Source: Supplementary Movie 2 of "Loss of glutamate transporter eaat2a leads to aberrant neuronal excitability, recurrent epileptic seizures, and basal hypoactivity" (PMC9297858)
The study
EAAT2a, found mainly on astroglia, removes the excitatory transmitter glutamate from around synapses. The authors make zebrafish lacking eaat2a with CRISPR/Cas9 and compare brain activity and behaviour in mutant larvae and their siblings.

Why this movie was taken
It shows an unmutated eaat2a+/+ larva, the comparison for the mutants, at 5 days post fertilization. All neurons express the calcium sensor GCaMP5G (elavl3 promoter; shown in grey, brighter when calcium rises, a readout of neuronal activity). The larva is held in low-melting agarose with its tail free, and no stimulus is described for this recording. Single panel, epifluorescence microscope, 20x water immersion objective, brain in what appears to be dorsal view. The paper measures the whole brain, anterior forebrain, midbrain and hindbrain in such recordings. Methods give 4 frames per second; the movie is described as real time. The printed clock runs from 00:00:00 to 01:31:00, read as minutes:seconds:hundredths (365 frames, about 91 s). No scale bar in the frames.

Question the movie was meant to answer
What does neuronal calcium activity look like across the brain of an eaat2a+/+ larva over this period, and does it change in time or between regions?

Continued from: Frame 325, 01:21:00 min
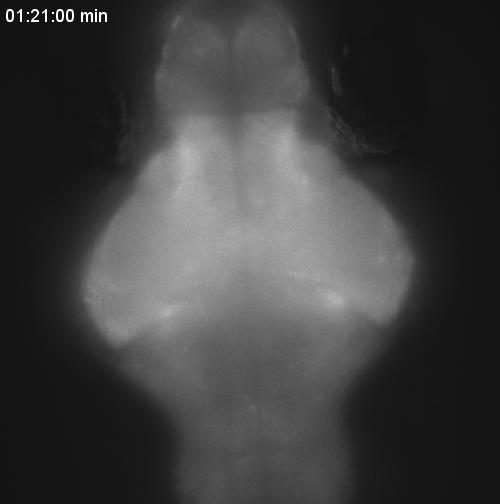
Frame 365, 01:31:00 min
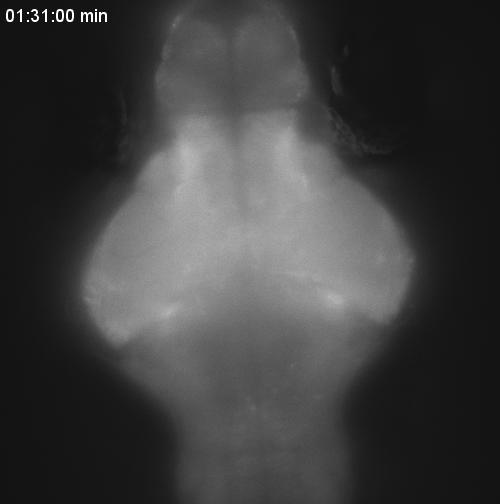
Forebrain neurons on both sides show one more slow rise in these last ten seconds, while the midbrain and hindbrain stay near rest. GCaMP5G climbs by 3 to 4% in both lobes toward 85 seconds and returns by about 87 seconds, in patches like those of the earlier forebrain changes. The front midbrain and central tectum change by only about 1%, the brain does not shift, and the tissue at the eyes does not jerk, so this is neither movement nor a shared volley.

Over the 91 seconds, this larva shows two kinds of activity. Small shared rises in the midbrain, cerebellum and hindbrain occur near 3, 30 and 33.5 seconds, a larger one near 50 seconds, and a pair from 60 and 62 seconds whose second burst takes in the whole brain; each begins with an eye movement, the last also with body movement. The forebrain also rises slowly on its own several times. Neurons with intact EAAT2a can thus be recruited across regions and still return to rest within seconds, probably through inhibition and glutamate uptake together. One larva cannot show EAAT2a's share; that needs the mutants.

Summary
Neurons in this larva excite one another largely through glutamate, while inhibition and astroglial uptake, including EAAT2a, normally keep excitation brief. Small shared calcium rises, up to about 5%, appear in the midbrain, cerebellum and hindbrain near 3, 30 and 33.5 s and fade within a few seconds. Near 50 s a larger one reaches 7 to 11% in the cerebellum and front midbrain and 3 to 4% in the forebrain, with the hindbrain rising first by a frame or two. From 60 s the cerebellum and hindbrain rise by 10 to 16%, begin to fall, and are overtaken from 61.75 s by a brain-wide burst: about 60% in the rear hindbrain, 50% in the outer cerebellum or front hindbrain, about 20% in the front and central midbrain and 17% in the forebrain. It holds for about a second. The hindbrain and most of the midbrain lose half their gain by about 64.5 s and the forebrain by 65.1 s; over 80% is gone by 70 s. Between these events, both forebrain lobes rise slowly by 2 to 4% several times while other regions stay nearly flat.

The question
Largely yes, for this larva. Neuronal calcium is near baseline most of the time, with short, self-ending population events of very different sizes. Activity changes in time: compare rest (0 to 2.5 s) with the rise near 50 s, the burst (62 to 64 s) and the return (70 to 91 s). It differs between regions: relative gains are largest in the cerebellum and hindbrain in most shared events, the front midbrain matches them near 50 s, and the forebrain takes part clearly only in the larger events but also changes alone. The brighter resting midbrain does not itself show more firing, and it makes midbrain gains look larger by eye. In the authors' recording of an eaat2a-/- larva, by contrast, a seizure signal is still above its starting level about two and a half minutes after its peak. Blur between layers and movement limit finer claims, and one larva cannot show typical event rates or EAAT2a's contribution.

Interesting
1. Every shared rise begins as tissue at one eye jerks within a frame or two and then drifts back over seconds, like the spontaneous saccades of other larvae (PMC5050213). The same eye moves near 3, 30 and 33.5 s and the other near 50 and 60 s; at 62 s both move and the hindbrain is tugged too. Before 60 s the midbrain and hindbrain stay in place, so the rises are not a focus effect. Confidence is high for the coincidence, moderate for saccades, low for cause and order. Filming eyes and tail at high speed, with and without paralysis, would test this.

2. The forebrain rises by 2 to 4% on both sides near 18, 25, 40, 57 and 85 s without matching gains elsewhere or eye jerks that would explain them. Slow changes in forebrain firing are likely. Confidence is high that the signal is regional, moderate that it is neuronal. Light-sheet imaging would show which cells take part.

3. Small paired spots beside the hindbrain midline stand out during the burst. They could be reticulospinal neurons, or cells of the medial inhibitory stripe whose activity follows swimming in other larvae (PMC6134141). Confidence is low, because focus also changed. Backfilling from the spinal cord and a glycinergic marker would separate these.

